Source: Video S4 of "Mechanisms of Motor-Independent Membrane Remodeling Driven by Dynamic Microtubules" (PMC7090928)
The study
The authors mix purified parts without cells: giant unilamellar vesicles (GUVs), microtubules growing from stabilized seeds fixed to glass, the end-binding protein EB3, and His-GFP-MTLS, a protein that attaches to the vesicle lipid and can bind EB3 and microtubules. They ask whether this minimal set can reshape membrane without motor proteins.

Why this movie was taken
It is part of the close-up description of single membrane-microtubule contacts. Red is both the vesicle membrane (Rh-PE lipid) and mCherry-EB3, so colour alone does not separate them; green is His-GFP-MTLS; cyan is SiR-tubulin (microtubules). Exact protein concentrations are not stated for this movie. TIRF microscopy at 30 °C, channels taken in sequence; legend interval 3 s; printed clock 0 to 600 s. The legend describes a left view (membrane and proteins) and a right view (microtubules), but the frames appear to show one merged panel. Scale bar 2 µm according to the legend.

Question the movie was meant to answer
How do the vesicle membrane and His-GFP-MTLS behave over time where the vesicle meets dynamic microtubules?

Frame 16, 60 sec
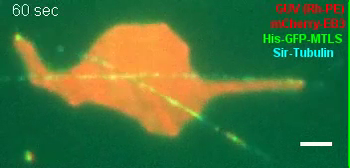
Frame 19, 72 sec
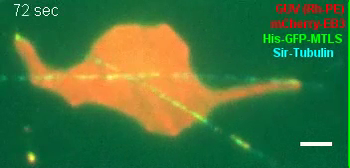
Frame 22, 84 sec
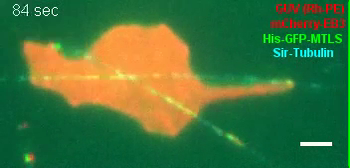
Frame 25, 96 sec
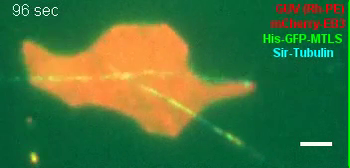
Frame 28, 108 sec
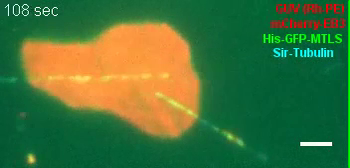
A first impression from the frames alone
Membrane tip slips back, is caught again on older lattice, then loses the lattice itself. Seen: the tube recoils about 1.4 µm between 48 and 60 s while SiR-tubulin stays standing ahead. It then almost stops, losing only about 0.25 and 0.45 µm in the next two steps, with linker concentrated near the tip 1.6-2 µm behind the microtubule end. By 96 s the lattice ahead is gone, and by 108 s the tube is gone. Known from other work: EB3 prefers the growing end and binds older lattice more weakly. Inference: when the tip bond failed, a linker cluster re-engaged old lattice strongly enough to hold the tube for about 24 s. This catch-after-slip step means lattice binding can bear load without a growing end, so failure of the hold and loss of the microtubule are separable steps.

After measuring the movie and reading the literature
Membrane tube slips partway and holds on microtubule
In one of three retractions of a single vesicle, a membrane tube lost the microtubule end, slipped back about 1.4 micrometres, stayed held along the microtubule for about 24 seconds and then collapsed as the microtubule disappeared, an event the paper's own supplementary kymograph already plots.

Not tested first: the channels cannot be separated, force was not measured, and no stabilized or EB3-free control exists for this movie. What holds the tube is therefore inference. Everything below concerns one event, 1 of 3 retractions of one vesicle.

The tube follows a microtubule end for 48 s, reaching 8.1 µm. By 60 s its tip has fallen back 1.42 µm. It then loses only 0.19 and 0.45 µm in two 12 s steps, 2.5 µm by 96 s, and is gone at 108 s. The file holds 51 distinct images, 12 s apart.

During the slow stage tubulin signal stands ahead of the membrane: 11, 12 and 20 counts, against 0.4 ± 1.0 (maximum 2.2) in 42 later images; at 96 s it is gone. Its end lies within about 0.6 µm of the membrane's 48 s position. The simplest reading is that the membrane released the end and exposed lattice it had covered. The tube base swings off the track while the distal part stays on it. Elsewhere in this movie tubes lose 3.5-3.9 µm in one step, so near-arrest is not passive recoil. The observation is confirmed.

The interpretation is partly supported. A lattice-dependent hold fits the joint loss of tubulin and tube. Re-catching by a linker cluster is not shown: the authors' model has bonds along the whole contact, and a tube losing its tip bond retracts to the next bound site. Green is rich near the tip, but colours are merged. A second microtubule is not excluded; brightness shows no doubling at 72 s and is inconclusive at 84 s.

Counts speak against generality. The second retraction is slow, then fast, without clear tubulin ahead; the third is a single collapse. None of four other movies shows the sequence, though only S5 offered a measured retraction.

The paper already plots the event. Fig. S4G is a kymograph of this vesicle with red slipping back, cyan left ahead, then both lost. Its legend says the membrane stays on the tip through growth and shrinking, which does not fit this retraction. Fig. S4D shows the linker before and after, not during; its scale bar disagrees with the movie's, so sizes are uncertain. Fig. 3I shows one partial fallback, Fig. 5C one slip with recovery, Fig. 6D simulated cases.

The nearest paper is the source itself; Ndc80 work (PMC12407084) already describes wall-borne load. What remains is a named intermediate stage in one event and a legend mismatch: ordinary, and low in interest.

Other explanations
1. Two microtubules in one track, the membrane on a shorter shrinking one (about 0.15). For: green-rich tip as in dTAC tubes; speckled SiR. Against: the end coincides with the former membrane tip; one line seen; all disappears together. Intensity test: at 72 s blue above background is about 11-17 on the bare proximal track and about 14 ahead, no twofold step; at 84 s it is about 12-20 proximally, 9 on the line and 21 at the spot ahead, inconclusive. Tube light contaminates both, so not excluded.
2. Membrane at the only shrinking end throughout, as the S4G legend implies (about 0.03): contradicted by tubulin ahead at three times and in the kymograph.
3. Slow recoil without a hold (about 0.04): other steps lose 3.5 µm (96-108 s) and 3.9 µm (408-420 s) in 12 s.
4. Display artefact (about 0.03): sequential colours do misalign at 0 s, but the effect spans three distinct images, beats the null, and is in the figure.

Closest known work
PMC7090928 (opened; source), nearest: same vesicle and event in Fig. S4G; lattice sliding without EB3, tip detachment and retraction to the next bound site in text and model. Left as new: only naming the slow held stage between end loss and microtubule loss, and the mismatch with the S4G legend.
PMC12407084 (opened, excerpts): Ndc80 slides on the microtubule wall with direction-dependent friction. Same idea of wall-borne load; different protein, no membrane.
PMC6459870 (not opened, abstract opening only): Ndc80 keeps beads on microtubules by diffusion.
PMC4557341 (not opened, abstract only): KIF1A motors pull vesicle tubes.

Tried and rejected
Noise as the source of the exposed tubulin (null of 42 images). Repeated frames. Membrane on a shrinking end throughout. Intensity test for two microtubules: no doubling at 72 s, inconclusive at 84 s. Repeats: the second retraction loses 0.71 and 0.78 µm, then 3.9 µm, with no clear tubulin ahead (SiR is dimmer then); the third collapses in one step; S5 advances 94 to 135 px, then drops to 95. Searches found no closer paper.

